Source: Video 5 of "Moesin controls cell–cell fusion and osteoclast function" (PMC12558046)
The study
Osteoclasts are multinucleated bone-resorbing cells formed when single precursor cells fuse. The authors use human and mouse osteoclast cultures, and mice, to study cell contacts, cell-cell fusion and bone resorption, and the part played by proteins that link actin to the plasma membrane.

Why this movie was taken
It belongs to the first, descriptive part of the work, one of three similar live recordings (Videos 3 to 5) of human osteoclasts. The cells derive from CD14+ blood monocytes of healthy donors, differentiated with M-CSF and RANKL; no knockdown or drug is mentioned. Single panel, transmitted-light DIC on a confocal microscope, grey only, with no fluorescent marker. One image every 5 min; the printed clock (h:min) runs from 00:00 to 02:40. No scale bar is visible in the frames shown, and the day of differentiation is not stated for this movie. Several file frames are repeats (about 33 distinct of 110).

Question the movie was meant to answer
How do neighbouring cells move, extend processes and contact each other over time, and do any of them fuse; if so, where and how soon after contact?

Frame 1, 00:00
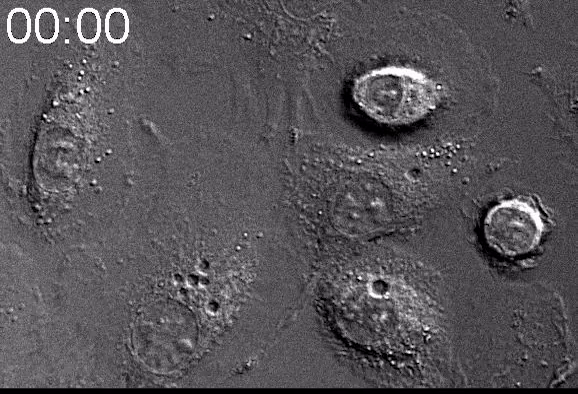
These are human blood monocytes being turned into osteoclasts. M-CSF keeps them alive and RANKL switches on the osteoclast programme, including the adhesion and fusion machinery. From other work, precursors migrate, probe each other with actin-driven lamellipodia and thin protrusions, and adhere; a few contacts then go on to merge membranes, pooling cytoplasm and nuclei into a larger cell that can resorb bone. ERM proteins such as moesin tie cortical actin to the plasma membrane, so they could influence both protrusion and how readily two membranes come together. This recording follows unperturbed cells to see which contacts lead to fusion.

At the start the cells I can make out each seem to hold one nucleus, so this group is probably still at the precursor stage. Several are flat and well spread, with large nuclei containing prominent nucleoli, and granular cytoplasm carrying refractile droplets or vesicles and a few vacuoles. Two others have thick bodies, giving steep DIC relief. One is an oval cell with its nucleus at one end and its cytoplasm tapering at the other, suggesting polarity; a faint arc well outside its body suggests that it also has a broad, thin lamella. The other is a round cell fringed by small membrane folds, probably ruffles. Both lie close to a spread cell, but thin lamellae barely register in DIC, so contact cannot be excluded. No fusion is evident yet.

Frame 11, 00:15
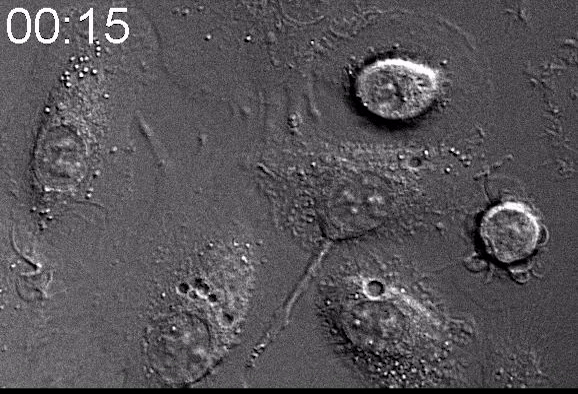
The precursors are actively remodelling their edges and probing their surroundings, but none has fused: the nuclei I can follow remain in separate cells. The central spread cell now has a long, straight process from one corner, passing between its two lower neighbours. Its far tip has hardly moved, and a faint strand already lay along this path at 00:00, so the process probably thickened or was drawn taut from an anchored extension rather than growing out anew. A trailing tail under actomyosin tension would fit, although a probing protrusion stabilised by actin remains possible. The lower-left cell's nucleus has shifted toward the tip, but contact is not clear.

The round cell reshapes its peripheral folds between successive five-minute images, consistent with rapid actin-driven ruffling. By 00:15 it carries rounded membrane loops and a fine process directed toward the central cell's margin; a second, hair-thin strand runs from one of its loops toward the lower-right cell, so it is probing two neighbours at once. DIC cannot tell whether either strand is a filopodium or a membrane nanotube. The oval cell's tapered end is blunter, so its apparent polarity is not fixed.

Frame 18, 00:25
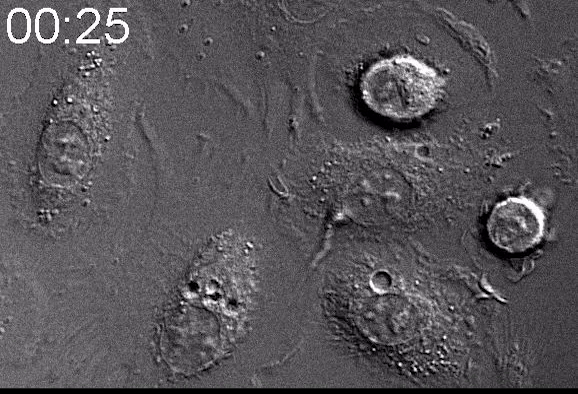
The central cell has released most of its long process: it still spanned the gap at 00:20, but by 00:25 the thick part is less than half as long and has a swollen base, with only a faint thread continuing beyond it. The cell's nucleus has also moved away from the old tip, farther than its neighbours' nuclei, and granular cytoplasm has withdrawn from that side. This strengthens the trailing-tail reading: probably the distal adhesion gave way and actomyosin tension recoiled the tail within one imaging interval. A faint curved strand near the former tip could be a retraction fibre.

The round cell's thin strands and loops had gone by 00:20, so that probing gave no lasting contact visible here. By 00:25 it carries a new fold underneath, and sharp ruffles have risen on the facing margin of the lower-right cell, though touching is not resolved. Folds on the faint arc around the oval cell show that its broad, thin lamella is active. No fusion is visible.

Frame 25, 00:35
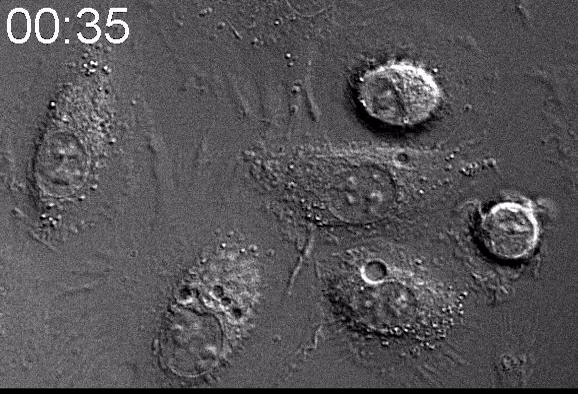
The central precursor is repolarising away from the round cell and toward the open space between its left-hand neighbours. By 00:30 it has thrown up looped folds, probably actin ruffles, on that side; by 00:35 the folds have gone, granular cytoplasm extends there and the nucleus has shifted the same way. Its margin facing the oval cell has straightened, suggesting a tensed actin bundle.

The remnant of the tail is still changing: a thin straight process reaches beyond the former stump at 00:30 and is shorter and thicker at 00:35, so part stayed attached or re-extended before shortening again.

The lower-right cell loses its sharp ruffles while its granular body compacts, leaving fine radial strands, probably retraction fibres. The round cell instead shows a broad folded skirt toward these neighbours by 00:35, so probing continues, but membrane contact is unresolved. The nuclei I can follow remain separate, with no visible fusion.

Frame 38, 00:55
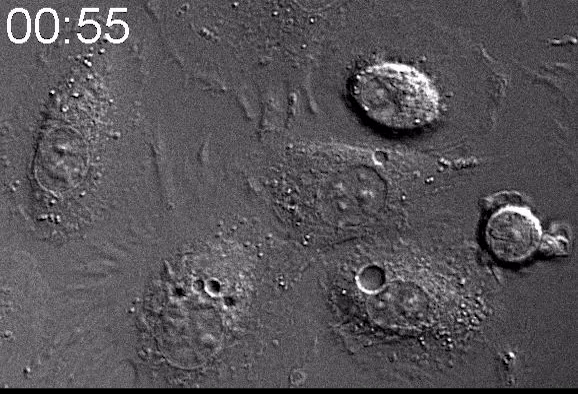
The precursors keep exploring without committing to a partner. The central cell finishes reeling in its process: only a short piece remains at 00:40, and none is evident by 00:50. Its granular left end has also drawn back and its nucleus has barely advanced, so the repolarisation I described was not sustained. On the opposite side its granules line up in a narrow taper pointing past the round cell, probably along cytoskeletal tracks in a tensed extension.

The round cell loses its skirt by 00:40, then sends out looped folds and a knobbly process toward the lower-right cell. By 00:55 its largest protrusion faces away from these neighbours, consistent with actin ruffling that has no fixed direction.

The lower-left cell flattens and broadens, and the lower-right cell's granules disperse again, suggesting respreading. A fine line between the lower-right and central cells could be a lamella edge or an early contact; DIC cannot distinguish these. The nuclei I can follow stay separate, so fusion is not evident.

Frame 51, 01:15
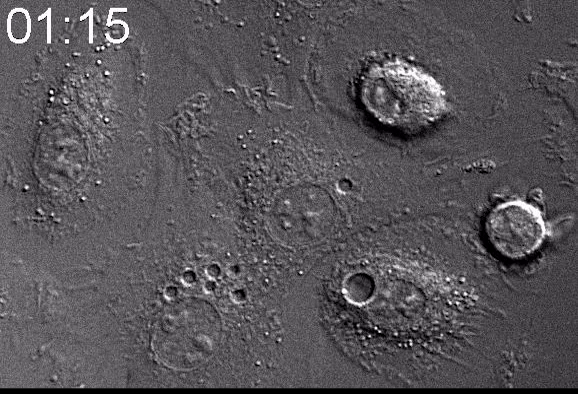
The central precursor has now polarised properly and is spreading into the open space between the oval cell and the left-hand cell. Up to 01:00 it kept its taut, straight margin. By 01:05 a granular lobe and ruffles had appeared on this side, and by 01:15 convoluted folds mark an advancing front well ahead of the granules. The nucleus moves by most of its own diameter, and the straight edge has gone. Its path bends toward the lower-left cell rather than straight up behind the ruffled front, so it is being drawn toward a neighbour as well as away from the oval cell. Probably actin-driven protrusion leads while actomyosin pulls the nucleus along. The granule row near the round cell stays behind and becomes isolated, so it may be a stranded tail rather than the active extension I suggested.

The lower-left cell flattens and sends droplets into the gap, and by 01:15 its granular margin and the central cell's nearly meet, though DIC cannot confirm contact. Its vacuoles become more sharply defined, from macropinocytosis or simply flattening into focus. On its other flank the central cell already lies against the lower-right cell: a sharp arc runs beside its nucleus from 01:00, and there the border stays visible. The lower-right cell's single vacuole has grown to about one and a half times its 00:00 diameter.

The round cell throws out a slender process toward the stranded row at 01:00, but it is gone by 01:05: another brief probe. Nuclei remain separate, with no visible fusion.

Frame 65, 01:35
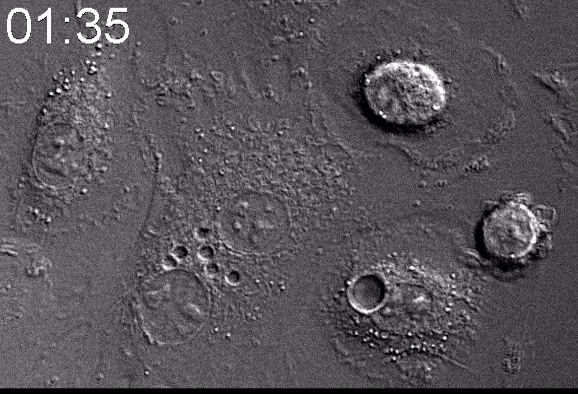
The central and lower-left precursors are now closely engaged, making this pair the strongest fusion candidate so far. The gap between their nuclear centres shrinks by about a third between 01:15 and 01:35, and the lower-left cell's vacuoles come to lie between them. At 01:20-01:30 the central cell still shows an oblique, granule-lined left margin. By 01:35 that margin has gone, its clustered granules are widely dispersed, and granular cytoplasm runs without a visible boundary from one nucleus to the other. The central cell's own vacuole, beside its nucleus since the start, disappears from view between 01:20 and 01:25, while one of the lower-left cell's vacuoles leaves its cluster for the side of the central nucleus by 01:35. Mixing of cytoplasm at a broad contact would explain all this, and broad contact is the commonest fusion route in other human osteoclast recordings (PMC6221100). One thin cell overlapping the other would look similar in DIC, so fusion is likely but not proven.

On its far side the pair has spread up to a faint line that has hardly moved since 00:00, probably the left-hand cell's lamella margin. That border persists.

The oval cell's lamella ruffles strongly from 01:25, and its rim approaches the stranded granule row. The round cell loses its protrusions by 01:20, then ruffles again, with no lasting contact evident.

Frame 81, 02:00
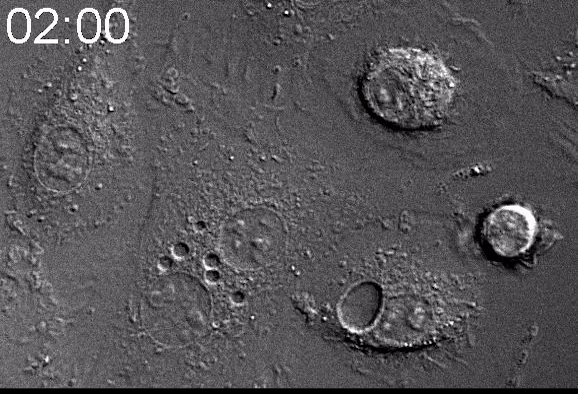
The central and lower-left precursors stay together, which strengthens the case for fusion without proving it. Their nuclei draw slightly closer and remain side by side for 25 minutes, and no boundary reappears in the granular cytoplasm. The vacuole that left the lower-left cluster sits right against the central nucleus by 01:50, while the others stay between the two nuclei. Shared cytoplasm fits this, but so would stable adhesion or overlap. The line between the pair and the left-hand cell persists, so this neighbour shows no such merging.

The lower-right cell begins to polarise toward this pair. Between 01:50 and 02:00 its granules pack into a sharp arc along the lower margin, its large vacuole, now about twice its starting diameter, deforms from round to oval, and a ruffled protrusion appears on the side facing the pair. Probably actomyosin tightens that margin and squeezes the vacuole while actin pushes out the front; contact is not resolved.

The oval cell's ruffled rim surges by 01:50 and reaches the stranded granules, then subsides, while its thick body broadens. The granules taper toward the round cell in that one image, then shorten, so any tether was transient. The round cell keeps ruffling without visible lasting contact.

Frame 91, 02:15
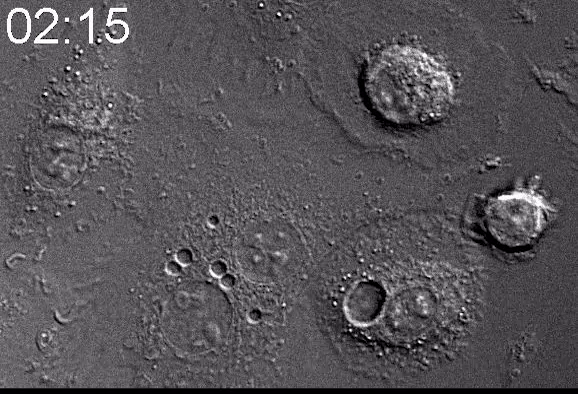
The lower-right precursor abandons its polarisation toward the pair and respreads in all directions. Its ruffled protrusion is gone by 02:05. The granule-packed margin then loosens, and by 02:15 granules surround a rounder vacuole and nucleus. Probably actomyosin tension along that margin relaxed, letting the cell flatten; the vacuole's return to round fits my squeezing idea. The faint arc above it, probably a lamella edge, still runs close to the round cell.

The pair instead moves toward this cell. Both nuclei and most of the intervening vacuoles shift the same way by about a quarter of a nuclear diameter, while the nuclei keep their spacing and the left-hand and oval cells' nuclei stay put. Such coordinated movement suggests mechanical coupling, by fusion or firm adhesion. As the pair moves off, the line marking the left-hand cell's facing margin fades by 02:15 and that cell's granular body bulges toward the vacated side, probably a lamella relaxing and respreading.

The oval cell's lamellar rim advances toward the pair while its thick body stays put, so protrusion is not yet pulling the body along. The round cell's ruffles switch sides, ending as a broad fold facing the lower-right cell. Contact there is plausible but unresolved, and no new fusion is evident.

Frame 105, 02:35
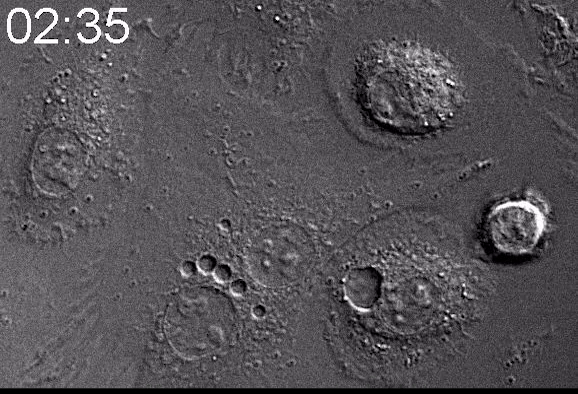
The lower-right precursor keeps reshaping its interior while the pair closes on its lamella. By 02:20 its vacuole flattens against the nucleus, by 02:25 it is indented there, and by 02:35 it is compact again. The nucleus itself probably presses into this soft compartment, so margin tension alone, my earlier explanation, looks incomplete. Ruffles along its lower margin at 02:20-02:25 subside by 02:30. The arc bounding its lamella again lies beside the central nucleus, as it did at 01:00-01:15, largely because the pair has moved toward it. This border remains visible where the two cells lie side by side, unlike the one inside the pair, so close apposition alone does not erase a boundary in these images.

Within the pair, four vacuoles gather into a curved row between nuclei that keep their spacing. This fits organelle rearrangement in shared cytoplasm, but also vacuoles collecting around the lower-left nucleus in a separate cell.

The round cell loses its broad fold by 02:20 and, after brief ruffling, is nearly smooth, so no lasting partnership is evident. The oval cell throws up a single looped fold on the side facing the left-hand cell at 02:20, gone by 02:25, and its nucleus becomes clearer as its thick body seems to flatten. No new fusion is visible.

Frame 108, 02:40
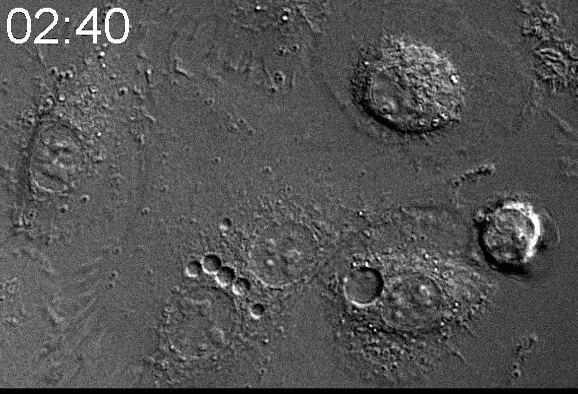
The left-hand precursor redraws its outer edge without going anywhere. Its outer margin has again become a sharp, nearly straight edge against the nucleus, which looks narrower; the same profile was present at the start and until about 01:40, before the cell flattened around 02:00. Probably actomyosin tension along that side has returned. Folds now lie along the faint line of its inner margin, which is where it has been throughout, so the edge is ruffling rather than advancing. The nucleus has stayed within a small fraction of its own diameter of its starting position, so this is fluctuating shape, not migration.

The lower-right cell's vacuole has rounded up and lost its flattened face against the nucleus, so that deformation was reversible, as a soft, fluid-filled compartment would allow. The cell's granules spread toward the round cell, which has shifted slightly toward it and carries small blebs or folds; touching is plausible but unresolved. Its lamellar arc lies right against the central nucleus and remains visible.

The pair's nuclei and vacuole row hold their arrangement, so the recording ends with close association lasting about an hour and with no boundary between the two. That makes a two-nucleus cell likely, but DIC never shows membranes merging, so the moment of fusion cannot be fixed.

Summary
Human osteoclast precursors protrude, adhere and migrate before fusing. In this unlabelled recording, most encounters are brief or unresolved. The central cell releases most of a long tail between 00:20 and 00:25, probably as an adhesion fails under actomyosin tension. After an unsustained turn, it polarises and moves away from the oval cell and toward the lower-left cell by 01:15, leaving a granule cluster behind. Between 01:25 and 01:35 its left margin disappears, its granules disperse and run without a boundary into those of the lower-left cell, and one of that cell's vacuoles moves toward the central nucleus. The nuclei converge until about 01:55, then keep their spacing and shift together to the end at 02:40, with vacuoles between them. The round cell repeatedly raises and withdraws ruffles, probably actin-driven, without visibly lasting contact. The lower-right cell lies against the central cell at 01:00-01:15 and again at the end, but a border stays visible; in between it contracts, briefly polarises around 02:00 and respreads. The left-hand cell's facing margin hardly moves. The oval cell's thick body broadens while its thin lamella ruffles. The system thus combines continuous probing with one selective, lasting association that probably becomes a fusion.

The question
This movie answers the question partly. Movement and extension are clear: the central cell's tail and its shortening (00:15–00:50), the round cell's changing ruffles throughout, and the central cell's migration (01:05–01:15). Contact is less certain, because thin lamellae barely register in DIC. The best case is the central and lower-left pair: granular margins nearly meet at 01:15, cytoplasm appears continuous from 01:35, and the nuclei, about a third closer by then, stay together and move as a unit. If they fused, it was probably across the broad face between the two nuclei between 01:25 and 01:35, roughly 10–20 minutes after the margins nearly met. In a sister recording a small cell's nucleus and granules pass into a large neighbour as their border vanishes; here the signs are similar but no such one-way entry is seen. Overlap or firm adhesion is not excluded, and no frame shows membranes merging, so this delay is an estimate. In other human osteoclast time-lapses, broad contacts made up 45% of fusions and tube tips under 7% (PMC6221100). No other pair gives convincing evidence of fusion.

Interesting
First, the lower-right cell's vacuole roughly doubles in diameter between 00:00 and 01:45, then changes shape with little further growth, while the other cells' vacuoles stay much smaller. Fluid uptake or endolysosomal fusion could cause this. I am confident of the enlargement, not the mechanism. Fluid-phase dextran, LAMP1 labelling, and macropinocytosis or PIKfyve inhibitors could test it.

Second, the granule cluster near the round cell stays almost in place after the central cell leaves, and is still there at 02:40. It could be shed cytoplasm or a migrasome-like remnant, but it might lie within another cell's thin lamella; the oval cell's rim reaches it at 01:50. Confidence is moderate for persistence, low for identity. Membrane dye, tetraspanin-4 labelling and electron microscopy would help.

Third, the border between the central and lower-left cells is lost, while the central cell's borders with the lower-right and left-hand cells remain or only fade, despite similar closeness. This suggests that proximity alone does not decide who fuses. The contrast is fairly clear; its cause is speculative. Loading cells with two cytoplasmic dyes, with F-actin and active-moesin reporters, would show when contents mix and what differs at the permissive contact.

